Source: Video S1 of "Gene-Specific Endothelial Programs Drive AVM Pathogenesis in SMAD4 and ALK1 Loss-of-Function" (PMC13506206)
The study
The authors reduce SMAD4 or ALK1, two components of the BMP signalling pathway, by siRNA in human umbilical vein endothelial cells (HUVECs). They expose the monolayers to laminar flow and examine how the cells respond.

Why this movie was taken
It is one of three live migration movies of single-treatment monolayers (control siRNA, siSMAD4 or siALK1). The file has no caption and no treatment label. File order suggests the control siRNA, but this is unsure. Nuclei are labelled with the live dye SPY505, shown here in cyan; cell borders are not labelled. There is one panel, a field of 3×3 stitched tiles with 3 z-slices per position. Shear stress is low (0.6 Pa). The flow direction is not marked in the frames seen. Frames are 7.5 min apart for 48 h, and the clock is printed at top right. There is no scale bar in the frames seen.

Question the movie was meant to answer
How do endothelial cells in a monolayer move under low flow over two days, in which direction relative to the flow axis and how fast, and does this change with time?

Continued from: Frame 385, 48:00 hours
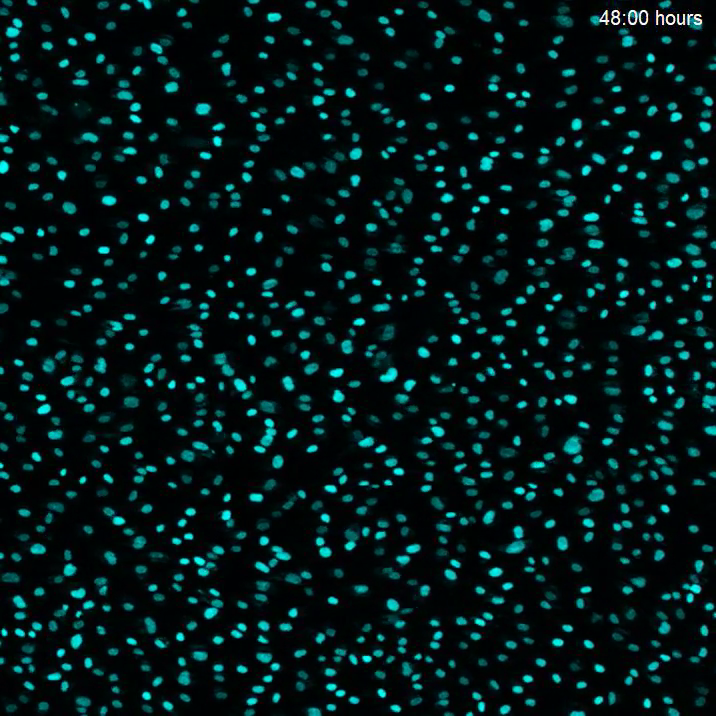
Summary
Endothelial cells sense shear through junctional complexes and the cytoskeleton, and BMP-ALK1-SMAD4 signalling tunes how they polarise, align and migrate. In other work SMAD4-depleted HUVECs align at only 0.1 Pa while controls do not, and ALK1 loss blocks such responses (PMC10503796). Here the layer began with nuclei in random orientation but already migrated with a bias toward one side. The bias weakened between 14:00 and 22:00, then strengthened from 24:00, when nuclei also turned into line with it: 38% lay within 30° of the migration axis at the start, 53% at 24:00 and about 70% from 32:00, without becoming more elongated. Divisions occurred early, became rare, then resumed from about 15:00, mostly separating daughters along the same axis. At 05:15, 10:08, 20:53, 37:00 and 47:23, 12 to 32 scattered nuclei brightened at once and nearly all were soon lost, probably dying. One loss opened a gap at 10:08 that neighbours filled by about 12:00. Nuclear number fell from about 1,140 to 870 in the first day, then recovered to about 960.

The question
The cells move persistently toward one side of the field (left), along what is probably the flow axis. About 45% went left and 13% right in the first six hours, about 38% and 27% at 14:00-22:00, and about 70% and 12% at 28:00-44:00. Median speed was about 0.65 nuclear length per hour at first, 0.5-0.6 in mid-movie and 0.35 in the last two hours, perhaps 10 falling to 5 µm/h if a nucleus is about 15 µm long. Large-nucleus cells are faster, so following them alone overstates speed. Flow is unmarked. Dying nuclei shift slightly to the right, and one fragmented nucleus did so too, which fits leftward, upstream migration, but this is inference. In the other two single-treatment movies cells nearly stop, show little lasting bias and align less or mainly crosswise. Those layers are denser and unlabelled, so treatment effects remain unproven.

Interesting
First, direction and orientation separate in time. A migration bias came first, weakened, and became strong only as nuclei aligned, while nuclear shape hardly changed. I am confident for nuclei, but cell shape is unseen. Labelling borders and Golgi at several shear levels would test whether alignment stabilises polarity.

Second, five synchronous losses hit scattered cells, often large-nucleus or multinucleate ones. I am confident that brightened nuclei were lost, and fairly sure they died. Nothing similar occurs in the other two movies, so the cause may be a disturbance in this chamber, such as a bubble, pressure surge or light damage. Caspase and membrane-integrity reporters with flow and pressure logs would test this.

Third, after about 15:00 daughter nuclei mostly separated along the migration axis, whereas early divisions had varied orientations. I am moderately sure, because this was judged by eye. Measuring spindle angles across shear levels and after LINC or junction disruption would test whether flow orients division.

